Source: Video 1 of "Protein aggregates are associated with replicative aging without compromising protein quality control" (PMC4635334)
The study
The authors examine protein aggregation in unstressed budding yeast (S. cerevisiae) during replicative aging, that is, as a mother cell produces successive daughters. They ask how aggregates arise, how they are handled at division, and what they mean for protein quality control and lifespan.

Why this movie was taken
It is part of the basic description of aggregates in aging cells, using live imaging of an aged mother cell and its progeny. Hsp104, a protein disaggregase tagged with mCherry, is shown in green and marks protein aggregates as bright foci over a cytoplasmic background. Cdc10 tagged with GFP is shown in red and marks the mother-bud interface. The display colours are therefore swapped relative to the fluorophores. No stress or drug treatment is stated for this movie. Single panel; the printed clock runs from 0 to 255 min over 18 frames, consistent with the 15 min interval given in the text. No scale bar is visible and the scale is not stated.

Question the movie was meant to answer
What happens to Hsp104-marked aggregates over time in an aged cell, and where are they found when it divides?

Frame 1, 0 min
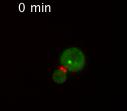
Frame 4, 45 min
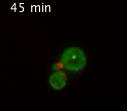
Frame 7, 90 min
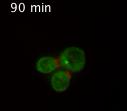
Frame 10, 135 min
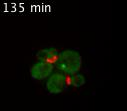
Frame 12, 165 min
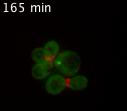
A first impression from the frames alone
The aggregate may approach the neck late in each budding cycle and withdraw afterwards. Seen: judged by eye, the focus is close to the neck at 0 min and farthest from the mother's bud site at 30-45 min. It then approaches the neck steadily, frame by frame, until 90 min, when Cdc10 dims. It is farther away at 105-150 min, close at 165 min (Cdc10 dim again), farther at 195-210 min, close at 225 min just before the collar dims, and farther by 255 min. The rhythm is roughly that of the mother's cycle. Established: the nucleus moves to the neck before anaphase and the mother's nuclear mass recoils afterwards, while vacuoles and ER are also repositioned through the cycle. Inference: the deposit may be coupled to such an organelle, or carried by cytoplasmic rearrangement, instead of wandering at random. Retention would then be tested at a repeating, predictable time. The reference site changes between cycles, so part of the rhythm could be geometric.

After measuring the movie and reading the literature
Aggregate may near bud neck at division
In one old yeast mother cell, the protein clump came closest to the bud neck within 15 minutes of each of three complete divisions, but only one approach was gradual, one retreat in four was missing, and the statistics depend on how the moving neck is treated.

An old yeast mother keeps one Hsp104-marked deposit through four divisions. The first reader saw it approach the neck late in each cycle and withdraw. The tests that would decide this, 3D tracking in many mothers with nuclear, ER and vacuole markers, cannot be run here: there is one cell, three complete cycles, frames 15 min apart and a 2D display.

The described distances are largely right. The deposit is nearest the neck within one frame of Cdc10 dimming in 3 of 3 complete cycles, and exactly at dimming in 2 of 3. If the neck is held still within each cycle, so that only the deposit's movement counts, the nearest point is at dimming in 3 of 3. So neck displacement alone does not make the dips.

How surprising this is depends on the test. For the dimming frame named in advance, shuffling within cycles gives p 0.003 to 0.011, but I chose that test after seeing the trace. When any phase may be the favoured one, actual distance shows nothing (p 0.24-0.60), and the frozen-neck measure is marginal by shuffling (p 0.042). An overall phase test also fails (p 0.40-0.45), with limited power. Freezing the neck is wrong if the mother rotates, which I cannot exclude.

The steady approach occurs in 1 of 3 cycles, from 17.6 to 9.1 px between 30 and 90 min. The others are single jumps. Withdrawal is less regular: after 90 min the deposit stays put for 30 min, after 165 and 240 min it moves off, and at 15 min it had already left. Some apparent withdrawal is the neck moving.

A plainer feature is a change of location. In 6 of 6 early frames the deposit lies over the mother's middle; in 12 of 12 frames from 90 min it is nearer the edge, on the colony-facing side. That makes short distances common without any timing mechanism. The dark, probably vacuolar, region lies mostly opposite, but no more than in mismatched frames.

I favour irregular motion in a cell with a moving bud site, at about 60%, and give timed carriage about 25%. Carriage by nucleus or ER is inference only. The text passages and figures I opened use the strain and movie for stability and inheritance and show no neck distance. Tethering of inclusions to nucleus or vacuole is already discussed in PMC4117435; only the timing would be new.

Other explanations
1. Cell-cycle-timed carriage by nucleus, ER or cytoplasm (about 25%). For: 3 of 3 minima within one frame of closing; 3 of 3 exact with neck frozen. Against: one cell, tests post hoc, actual-neck result not phase-free significant, no withdrawal for 30 min after 90 min, no marker. Frozen necks assume the mother does not rotate; if the neck's apparent movement is rotation, the actual-neck result is the proper one, and it is weaker.
2. Displacement by the vacuole's own cycle (about 10%). For: contrast of the dark, probably vacuolar, region varies with phase (p 0.02, one of three tests, uncorrected). Against: contrast does not correlate with distance (Spearman 0.13, p 0.61; from 90 min 0.25, p 0.43), and the dark region lies opposite the focus no more than in time-swapped pairs (-0.61 v -0.59, p 0.31).
3. Projection, depth or neck-assignment error (about 5%). For: 2D display; mother and daughter Cdc10 merge at 105-165 min. Against: jitter, flux and sharpness checks.

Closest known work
Nearest: PMC4117435 (opened at passages), which sets random diffusion against tethering and states that large inclusions in earlier tracking were IPOD and JUNQ tethered to vacuole and nucleus. Same: inclusion position set by an organelle. Differs: heat or Htt103Q aggregates; no neck distance by phase in passages read. What would be new: timing of an age deposit's approach to the neck across successive cycles.
PMC5331209 (review, opened at passages): inclusions at nucleus or vacuole, Vac17/Myo2 and actin; no periodic approach in passages read.
PMC4347614 (opened at passages): diffusion and neck-escape model.
PMC4061010 (opened at passages): fission yeast Hsp104 aggregates diffuse, not linked to organelles.
Searches (titles and abstracts only) found no such timed approach.

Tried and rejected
Purely geometric rhythm: rejected as a full account, since dips remain with the neck frozen. Swapping necks between cycles: pattern inconsistent. Vacuole opposition and contrast as driver: not frame-specific, no correlation. Defocus and bleaching: cell mean falls 59 to 29 but focus tracking is unaffected. "No rhythm at all": withdrawn after checks. Video 2: unsuitable.

